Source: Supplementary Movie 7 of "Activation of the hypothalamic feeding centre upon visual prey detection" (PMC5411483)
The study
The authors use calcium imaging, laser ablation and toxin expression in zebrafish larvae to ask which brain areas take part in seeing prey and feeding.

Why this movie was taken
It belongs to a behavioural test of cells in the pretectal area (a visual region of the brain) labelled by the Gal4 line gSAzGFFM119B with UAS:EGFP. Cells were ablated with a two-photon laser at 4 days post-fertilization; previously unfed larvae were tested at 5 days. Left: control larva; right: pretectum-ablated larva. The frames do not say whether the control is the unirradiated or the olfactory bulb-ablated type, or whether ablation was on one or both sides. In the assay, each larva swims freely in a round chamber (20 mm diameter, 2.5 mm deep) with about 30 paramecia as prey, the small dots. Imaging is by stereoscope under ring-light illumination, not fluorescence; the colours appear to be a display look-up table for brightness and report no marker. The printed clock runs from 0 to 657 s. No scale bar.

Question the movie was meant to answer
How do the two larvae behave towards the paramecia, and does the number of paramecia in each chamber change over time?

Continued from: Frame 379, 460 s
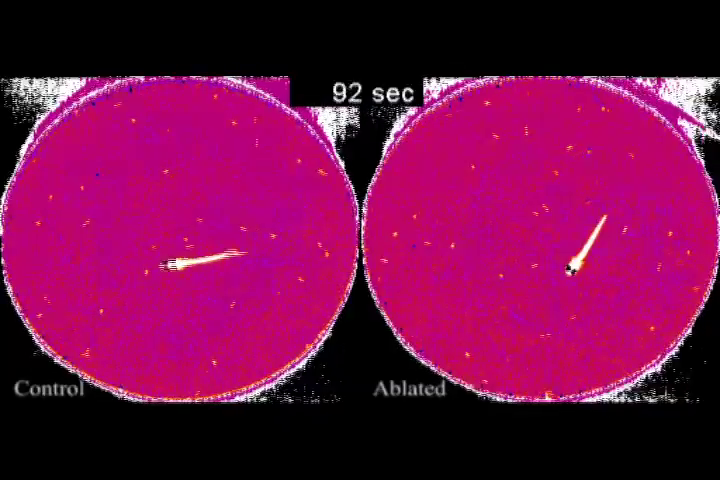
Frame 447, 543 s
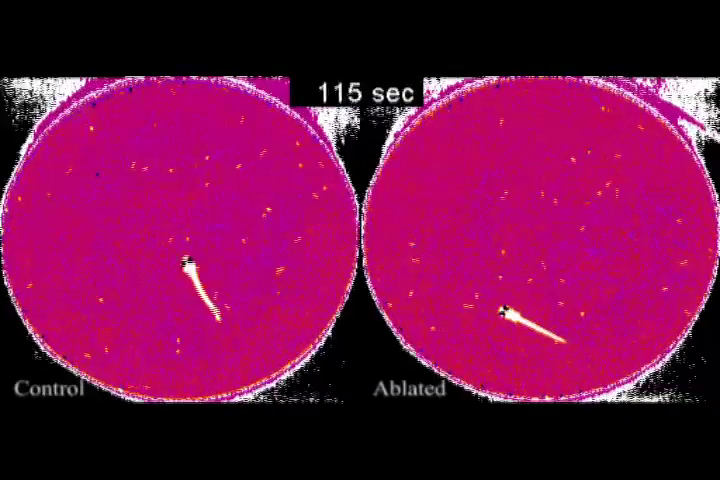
The ablated larva goes from fast exploration to a long stop, while the control keeps travelling and turning. Between 92 and 107 s the ablated larva's head covers about 43 mm, less than the control's roughly 58 mm but still vigorous. At about 100 s it swims into paramecia just ahead, and at least one slips along its right side uneaten. It reaches the wall region by 103 s and is more than 11 mm away by 107 s, so bout and turning circuits clearly remain strong. From 107 to 115 s it stays in the same place, its heading changed by only about 10 degrees. At the end, paramecia lie about 2 mm off its right side without drawing a turn. Missing prey signals could explain this, but so could ordinary rest.

The control's possible approach at 92 s ends without a capture: the paramecium comes within half a millimetre of its left eye, but the larva turns away to the right and that prey stays visible. By 96 s it is nearly 5 mm away, facing almost the opposite way. After more reversals and a rest near the wall it slows, then turns right in several small steps to end with paramecia 1 to 2 mm ahead, probably by visual orienting or chance. Both chambers remain well stocked.

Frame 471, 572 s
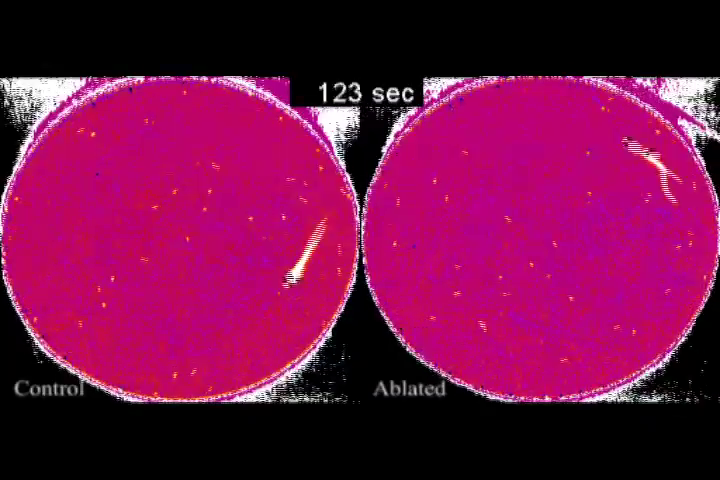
The control larva makes another candidate strike. It crosses about 8 mm in two bouts with successive right turns, and at about 117 s a close pair of paramecia lies straight ahead. It swims directly onto them within about half a second and both vanish at its snout. It then veers left to the wall, turns right twice and leaves. Neither is seen in the vacated water at first, though a dot that appears beside its flank about 2 s later could be one of them, so capture of at least one is likely but unproven. My prey-orienting reading at 115 s weakens: a dot then about 1 mm ahead is still in the same place after the larva swam over it, so it was not eaten and may not be a paramecium.

The ablated larva ends its long stop with a burst: after a right turn of only about 15 degrees, it swings right by about 75 degrees and its head moves about 7.5 mm within roughly a second. The stop was therefore a pause, not lost motor drive. It glides toward the wall in bouts, turning right, away from paramecia that had been ahead and slightly left. Near the wall it swings left by about 100 degrees with its tail bent, and paramecia remain visible beside its new path. This fits wall avoidance, with poor prey recognition possible but unproven. Both chambers remain well stocked.

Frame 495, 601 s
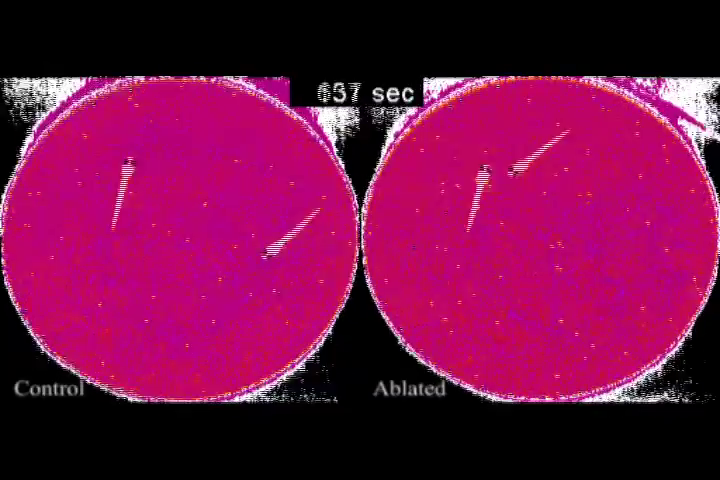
The control larva keeps searching by repeated turning. After one left turn of about 40 degrees, it makes four successive right turns from 124 to 129 s, together about 300 degrees, with its tail caught mid-bend. Paramecia lie just ahead of its snout at 128 s, so the last turns could be prey-guided, but no strike is resolved and looping exploration would look the same.

The ablated larva curves left by roughly 55 degrees away from the wall, then creeps forward in shrinking steps, with no clear pursuit. Its graded steering and speed control clearly persist.

The clock then jumps from 130 s to 657 s, its two readings superimposed, skipping nearly 530 s in which most feeding could have occurred. The last view blends moments either side of the cut, so each chamber appears to hold two larvae, one of each pair at its former position. Both sets of paramecia are superimposed too, so prey loss cannot yet be judged; unmixed views are needed for that comparison.

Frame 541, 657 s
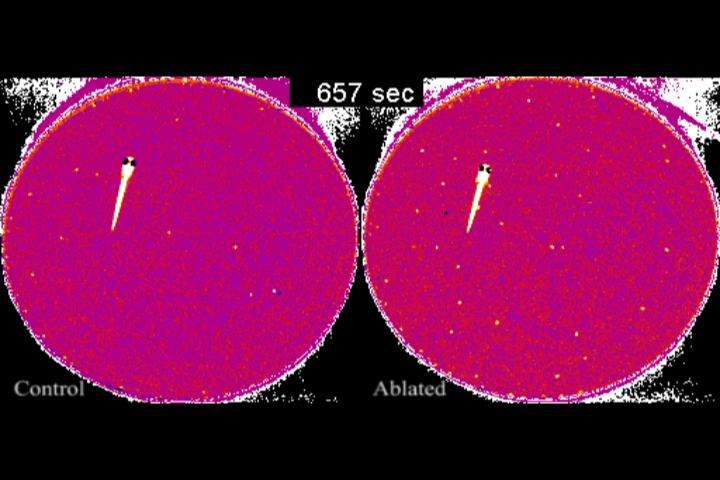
The control larva has evidently eaten much of its prey during the unseen minutes, while the ablated larva has eaten few if any. With the images no longer blended, roughly 10 to 15 dots remain with the control, against about 30 with the ablated larva, both from about 30 at the start.

Because paramecia persist in the ablated chamber, prey dying on their own is an unlikely cause of the control's loss. The few immobile dots could hide some feeding there, but not a similar loss. With vigorous swimming and turning seen earlier, the deficit probably lies in turning sight of prey into capture, through pretectal links to hunting motor circuits or hypothalamic feeding centres. In other larval work, removing a different set of pretectal neurons also cut prey capture, with fewer and shorter hunts but unchanged swimming speed, looming escapes and optomotor responses (PMC6783268). Reduced appetite or collateral laser damage remains possible, and this is one pair.

The final moment is held still, so both larvae's straight, motionless posture says nothing about resting.

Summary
Each chamber pairs a hungry 5-day-old larva with swimming paramecia. In other larval zebrafish work, retinal signals reach the tectum and pretectum, which recruit hindbrain and spinal circuits for eye convergence, fine turns and strikes. Times here follow the printed clock.

At 0 s both larvae had about 30 prey. Up to 130 s both swam in bouts and pauses, turned sharply, left walls and crossed open water; the control's head covered roughly 350 mm and the ablated larva's roughly 275 mm, so ablation did not abolish swimming or steering. The control made several prey-directed moves. At about 27, 58, 71 to 73 and 117 s it moved straight onto paramecia that then vanished at its snout, most cleanly at 58 s; at 73 and 117 s a dot emerging later beside its body could be a lost one. The ablated larva passed close prey uneaten at about 48, 74 and 100 s; one paramecium it turned over at 17 s was not seen again. No capture is proven in either.

The movie then skips nearly 530 s. At 657 s roughly 10 to 15 dots remain with the control and about 30 with the ablated larva. Most of the control's feeding happened unseen.

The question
The movie answers partly. Prey number fell by more than half with the control but changed little with the ablated larva; comparing 0 s with 657 s shows this most clearly. The frames at 40, 72 and 88 s show both chambers still well stocked and both larvae active.

Behaviour towards prey is less clear. The control made more convincing prey-directed turns and several candidate strikes, whereas the ablated larva showed no sustained pursuit, but eyes and mouth are too poorly resolved to identify hunts. The result fits impaired prey capture, not paralysis. One pair, immobile dots in the counts, an unspecified control and the unseen interval prevent a firm conclusion about cause.

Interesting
1. The ablated larva kept graded steering, large turns and apparent wall avoidance. The pretectal cells may serve hunting more than general swimming, as found after removal of another pretectal population (PMC6783268). I am fairly confident about the preserved movement, less about the cause. Test: track tail and eyes at high speed, and measure optomotor, optokinetic and looming responses after ablation.

2. The ablated larva slid past paramecia at its snout and turned from others. It may fail to recognise prey, aim or feel motivated to eat. Confidence is low, since the control also left close prey uneaten at about 19, 85 and 93 s. Test: present virtual prey to restrained larvae, scoring eye convergence, and image tectal and hypothalamic activity; offer food that needs no visual hunting.

3. The control's count drifted down by about three by 130 s while the ablated larva's did not fall, and the control had lost about 20 by 657 s. An even rate predicts about four early captures, so steady feeding from the start fits, without needing a later speed-up. Confidence is low because the early drop is close to the counting error. Test: film continuously, timing every capture, with and without prior acclimation.

